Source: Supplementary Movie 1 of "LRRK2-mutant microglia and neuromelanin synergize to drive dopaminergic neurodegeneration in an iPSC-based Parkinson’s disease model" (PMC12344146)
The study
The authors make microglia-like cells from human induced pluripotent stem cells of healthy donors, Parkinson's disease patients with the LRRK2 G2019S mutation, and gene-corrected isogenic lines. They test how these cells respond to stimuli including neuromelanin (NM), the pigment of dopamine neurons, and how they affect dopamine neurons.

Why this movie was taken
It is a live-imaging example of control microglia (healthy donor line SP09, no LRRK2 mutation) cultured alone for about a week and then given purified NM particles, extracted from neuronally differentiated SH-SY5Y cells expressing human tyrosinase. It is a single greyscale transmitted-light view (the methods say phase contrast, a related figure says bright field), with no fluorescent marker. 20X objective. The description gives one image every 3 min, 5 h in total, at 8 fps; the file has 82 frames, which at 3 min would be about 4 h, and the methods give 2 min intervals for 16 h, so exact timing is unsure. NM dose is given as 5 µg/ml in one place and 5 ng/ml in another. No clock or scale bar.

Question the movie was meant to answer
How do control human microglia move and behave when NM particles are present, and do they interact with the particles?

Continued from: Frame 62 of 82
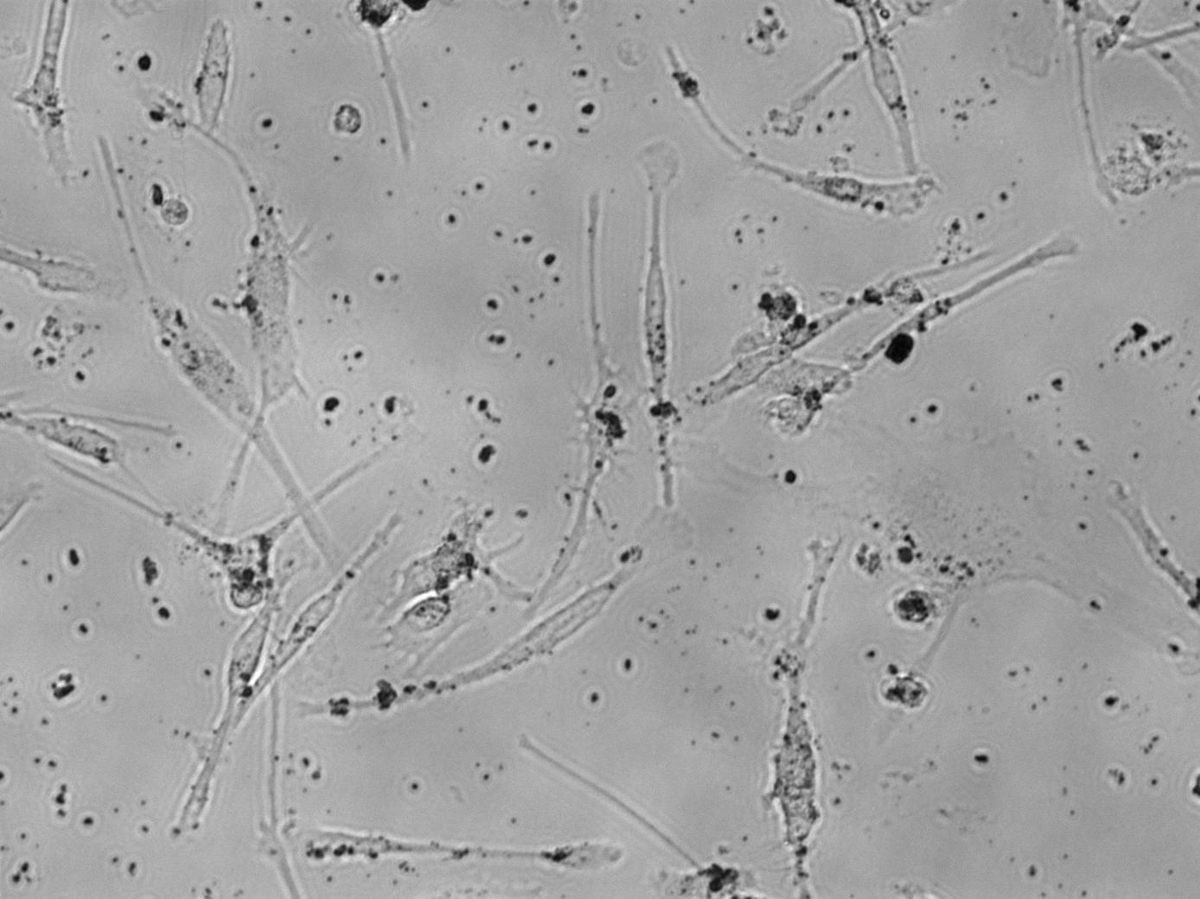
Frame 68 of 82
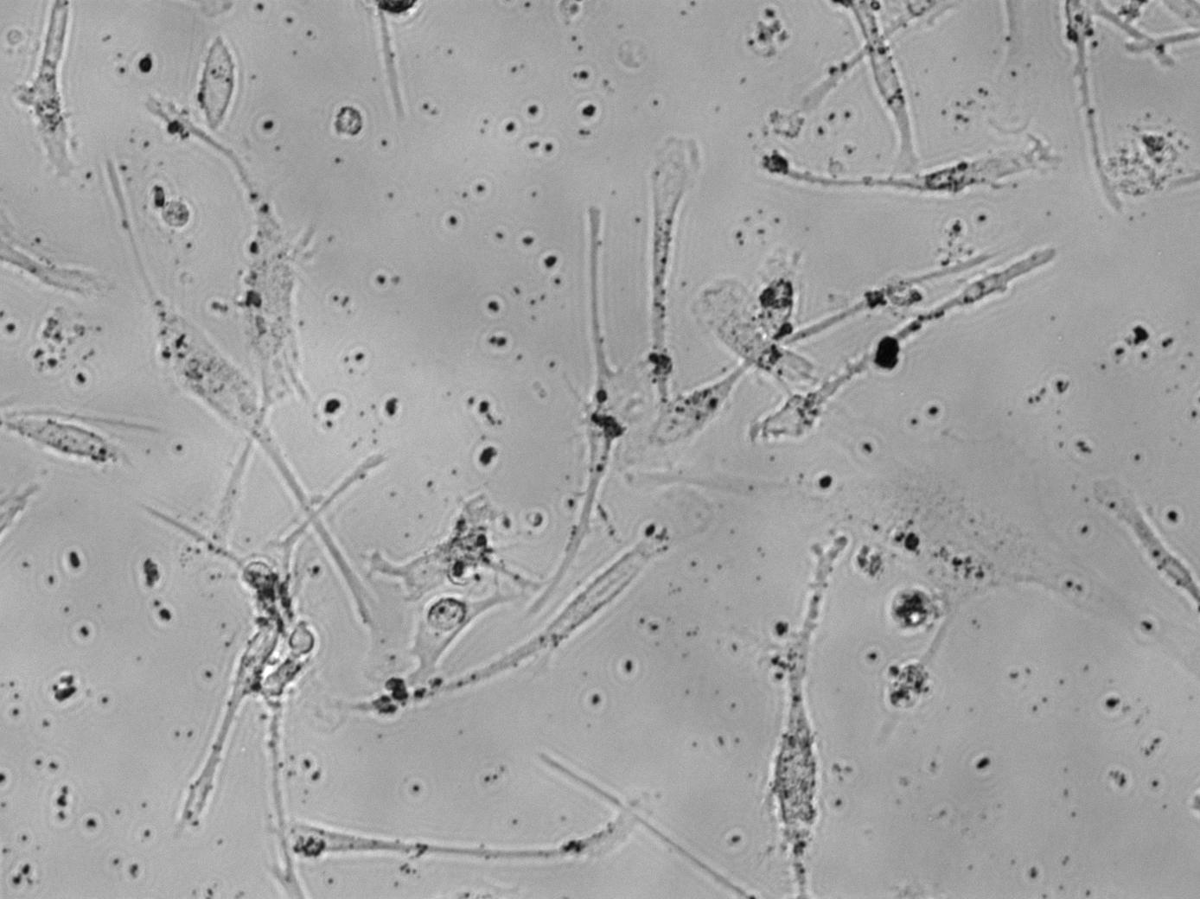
The microglia are turning protrusions into real movement: bodies follow new fronts and rears let go. Beside the oblique paired spindles, the flat cell pushes a thin sheet past the upper spindle; the sheet grows gradually, then granular cytoplasm streams into it, mostly after frame 66. The upper spindle's far end opens into a fan as its body slides beyond this crossing, drawing out a thin rear process. As the overlap clears, the ruffled lobe below looks continuous with the lower spindle, so it may not have been a separate neighbour's.

The straight central spindle carries its granules toward its fan while its rear shortens, so that protrusion was productive. The spindle that came in from the top releases its rear mainly around frames 66–67, and its pigment compacts and rides along. In the flattened, clump-bearing cell near the centre, the trailing clump catches up with the other and merges with it by about frame 67.

Near the pigment-laden cell, one of the crossed spindles collapses its upper process within one interval and rounds up with bulging lobes, fitting sudden adhesion loss and cortical contraction; death remains possible.

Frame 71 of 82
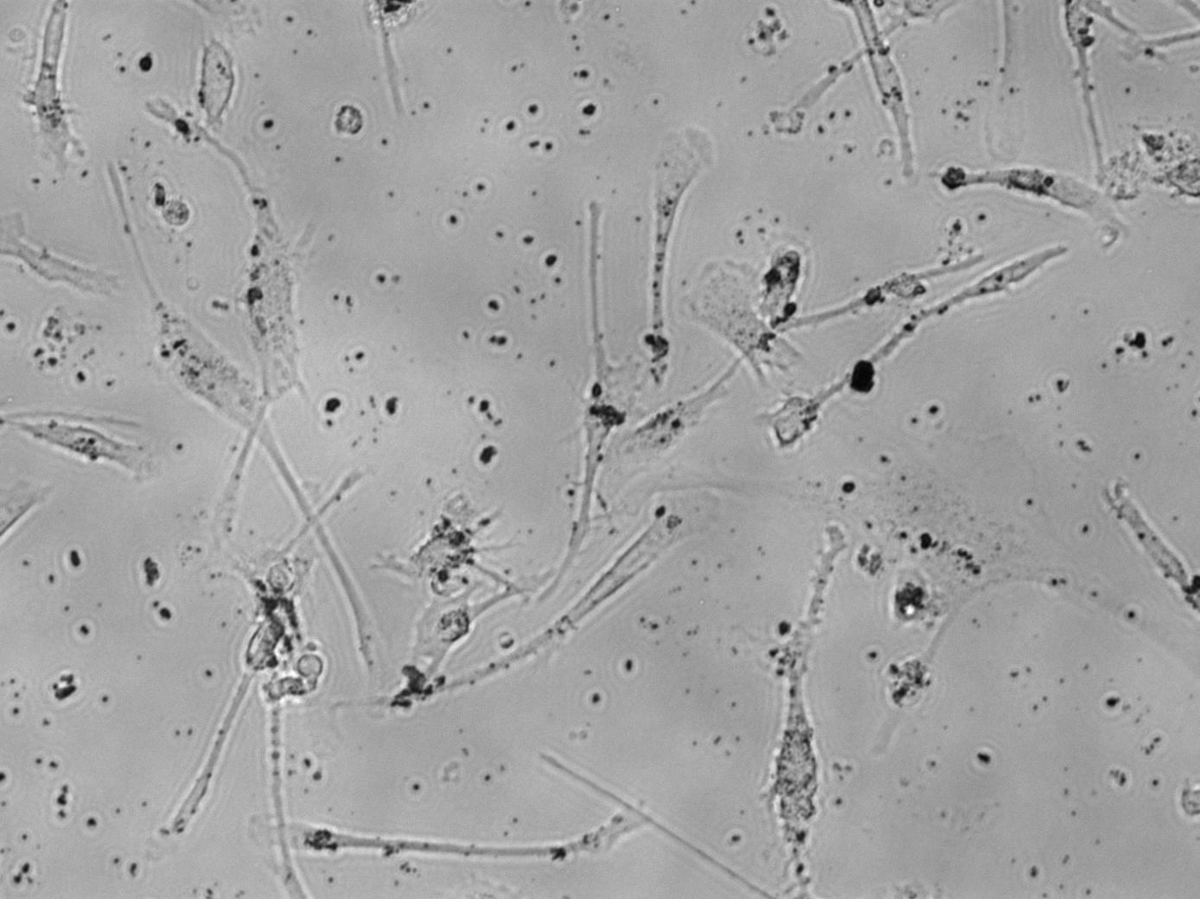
The microglia are moving in a stretch-then-release cycle, clearest in the spindle that came in from the top, now at upper right. Its leading end advances first while the pigmented rear barely moves; then the rear pulls up over the last two intervals, as the front stalls, leaving a much shorter cell with its pigment mass still at the rear tip. Tension loading and then releasing rear adhesions would explain this order.

In the lower oblique spindle, the large particle shifts toward the ruffled end mainly in the first interval. The end swings, then rounds up, supporting attachment to this cell, though not engulfment. The upper oblique spindle's body crawls away in the opposite direction, drawing out a thin rear process, while the flat cell keeps its broad sheet across that process.

The grain on the very flat cell moves inward along its curved edge, now roughly twice as fast as when it crept along the margin. The star-shaped cell left of the central spindles draws in its broad arms and bears fine spikes by frame 71, probably retraction fibres or filopodia. In the cluster below the crossed spindles, one side process disappears and rounded lobes persist, so dying and stressed cells remain indistinguishable.

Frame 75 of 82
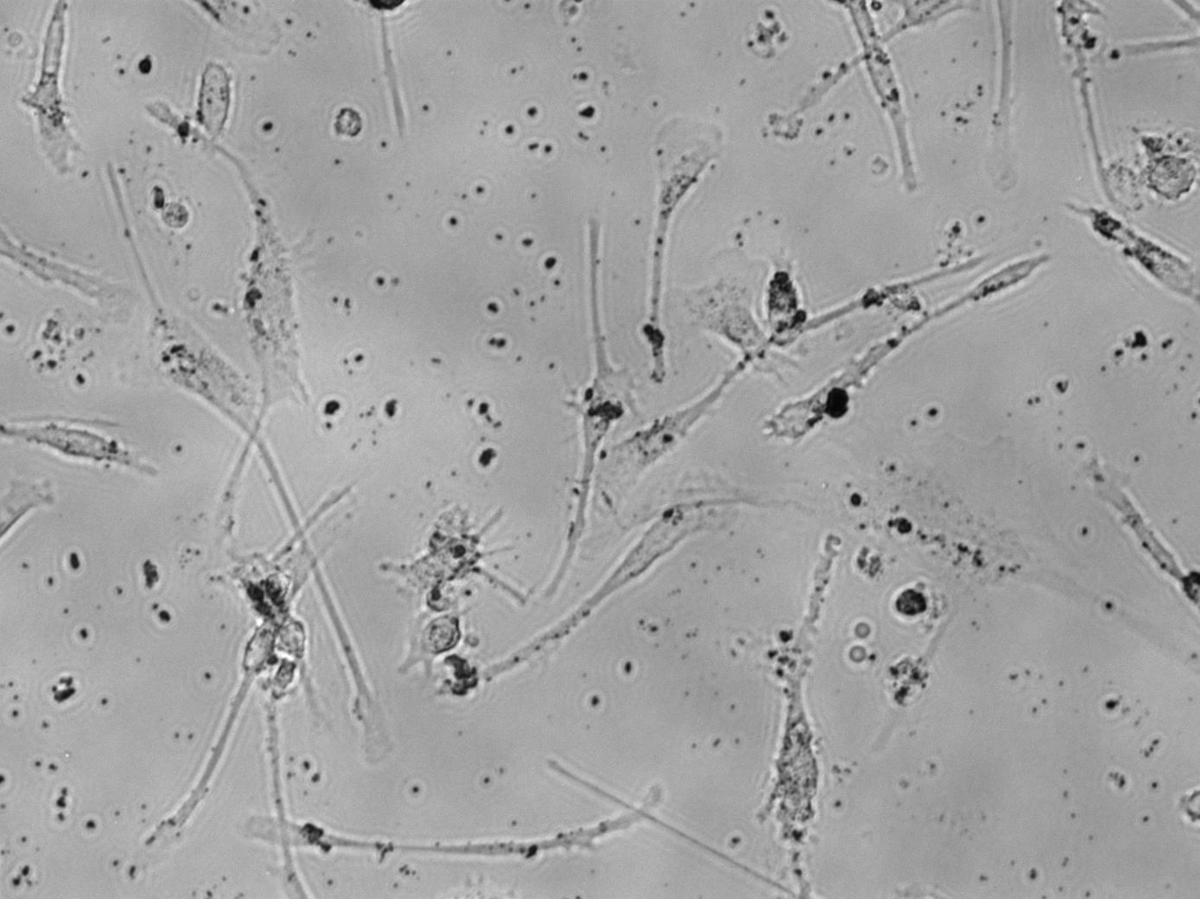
The microglia continue to crawl with pigment, but not all use the stretch-then-release pattern. The spindle at upper right advances steadily, front and pigmented rear together, and draws out a thin tail behind its pigment. My description of its movement as a cycle was therefore too general: adhesion turnover can also keep pace with protrusion.

In the lower oblique spindle, the large particle travels toward the ruffled end until frame 74, then nearly stalls as the process behind it thickens and the end ruffles. This strengthens attachment to this cell, while engulfment remains unproven. Outlying grains on the very flat cell move evenly inward, about twice as fast as in the previous interval, and join the pigment near its centre, again fitting retrograde flow.

The flattened, clump-bearing cell near the centre loses its tail and gathers its pigment into one mass at the rear. One crossed spindle opens a thin fan at its lower end. The pigmented body beside the very flat cell rounds up, and small round bodies appear next to it by frame 73, possibly blebs from a stressed cell or drifting debris.

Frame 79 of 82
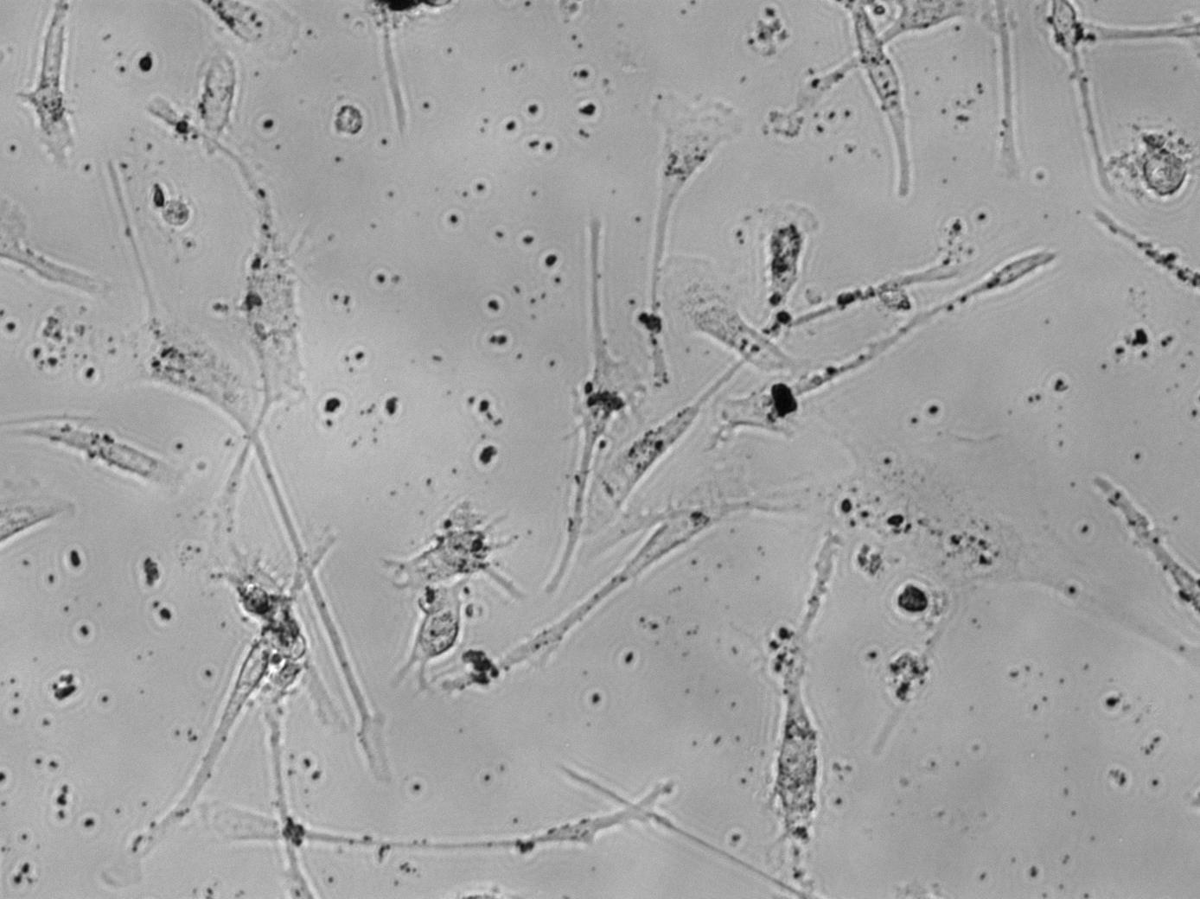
The microglia beside the oblique paired spindles are re-polarising and crawling apart. The compact, pigmented cell lengthens mostly by frame 77, spreads a thin front and draws out a tail, leaving one or two grains near the upper spindle. The flat cell elongates across the upper spindle's thin rear process, while that spindle's own body keeps moving away at the far end.

In the lower spindle, the ruffled end extends before the large particle moves; the particle follows mainly after frame 77. Protrusion first, then pulling of the attached load, would explain this order, but engulfment is still unproven.

The spindle at upper right leaves the field, trailing pigment along a thin rear process. The round cell below the spiked one stretches out, and the lobed cluster below the crossed spindles elongates, favouring reversible rounding over death. The small round bodies beside the very flat cell disperse by frame 78, so they were probably drifting debris rather than attached blebs.

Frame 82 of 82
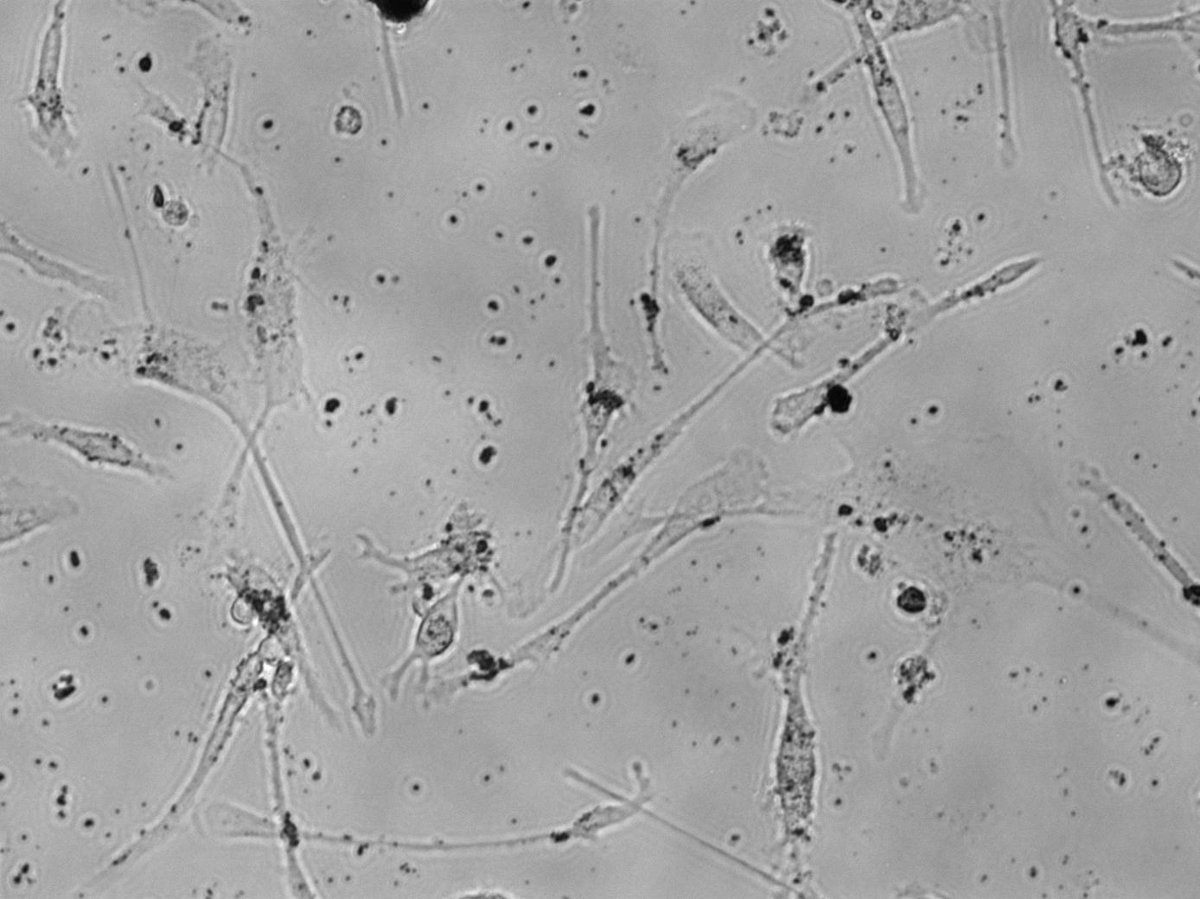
The microglia end the movie still contracting, protruding and carrying pigment. In the lower oblique spindle, the ruffled end rounds up while the large particle stays put; the end and particle then retreat together toward the far tip after frame 80, reversing their earlier advance. Actomyosin shortening of a process bound to the particle would explain this. The load still sits at the cell's edge, so attachment is well supported but engulfment is not shown.

Its upper neighbour keeps moving the opposite way, its body trailing a lengthening rear process. A granular body beside that pair comes to lie across the lower spindle, but overlap prevents calling it a transfer. Nearby, the compact pigmented cell loses its thin front, while the flat cell below holds a broad sheet at frame 80 and draws it in by the next frame, becoming a narrow rod. The spiked cell extends a blunt arm.

Overall, these control microglia remain motile, bind neuromelanin, and pull or carry it. Many free grains remain. The small round cell at the very flat cell is still packed with the pigment that entered its outline early on, the best candidate for uptake, though transmitted light alone cannot prove internalisation or degradation.

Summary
Microglia are phagocytes that crawl by pushing out actin-rich fronts and releasing their rears. They bind particles, pull them in by membrane flow or contraction, and normally pass them to lysosomes. Times assume 3 min per frame.

At the start, separate, mostly spindle-shaped cells lay among neuromelanin grains, some already in contact. Pigment was still settling: stationary grains roughly doubled over the first hour, then levelled off. Within about 15 min (frame 6), a small round cell had taken a clump within its outline, a flattened cell had pulled one in and a small spindle was towing pigment. From about 35 to 80 min (frames 12–28), grains moved along processes toward cell bodies, retracting processes brought more, and a loaded cell took a second clump. Around 90–145 min (frames 32–48), cells rounded, respread and handled a very large particle, which travelled with them. From 150 to 245 min (frames 51–82), loaded cells kept re-polarising and crawling, some by stretch and release, others steadily. Cargo moved, stalled and even reversed, not always in step with the front. More than half of the grains lying still at frame 20 were still in place at the end, so collection was local and incomplete.

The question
The movie answers this partly. It shows clearly that control microglia stay motile and interact physically with neuromelanin. Engulfment-like capture appears in frames 1–6, inward transport in frames 6–12 and 62–75, collection by already loaded cells in frames 23–32, and movement of the large particle in frames 29–82. Loaded cells still crawl in frames 62–82.

It does not prove internalisation or degradation: the round cell's pigment could lie on its surface, other pigment often sits at cell edges, and overlap blurs ownership. Early gains partly reflect settling. Nor does it show attraction, since cells left nearby grains untouched. Without untreated or inert-particle controls, I cannot say that neuromelanin changed their movement or shape, or that binding is pigment-specific.

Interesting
First, a small round cell on the very flat cell gives the best sign of uptake. A clump at its rim spread within its outline in three intervals (frames 1–4) and broke into grains; dark pigment then filled about nine-tenths of its area by frame 58. I am fairly confident of capture, less so of internalisation, since rounding also darkens a cell. Confocal stacks with membrane and lysosome dyes would test it.

Second, cargo moves independently of the cell front. In one spindle the clumps ran back toward the body, paused, then turned round (frames 48–57). On the very flat cell a grain crept along the edge, then ran inward about five times faster (frames 57–75). The movement is clear but the mechanism is not: actin retrograde flow carries surface-bound virus particles along cell protrusions in other cells (PMC2518865), but vesicle transport also fits. Actin, myosin or microtubule inhibitors would separate these.

Third, a particle too large for easy engulfment was held and moved for much of the movie (frames 29–82), possibly passing between cells. This could be stalled phagocytosis or shared handling. Attachment is well supported; transfer is weakly supported. Sparse labelling and graded particle sizes would test it.

Fourth, rounding was often reversible (frames 32–39, 68–79), so round cells should not be scored as dead. A live death dye, with and without neuromelanin, would show whether pigment promotes rounding or death.

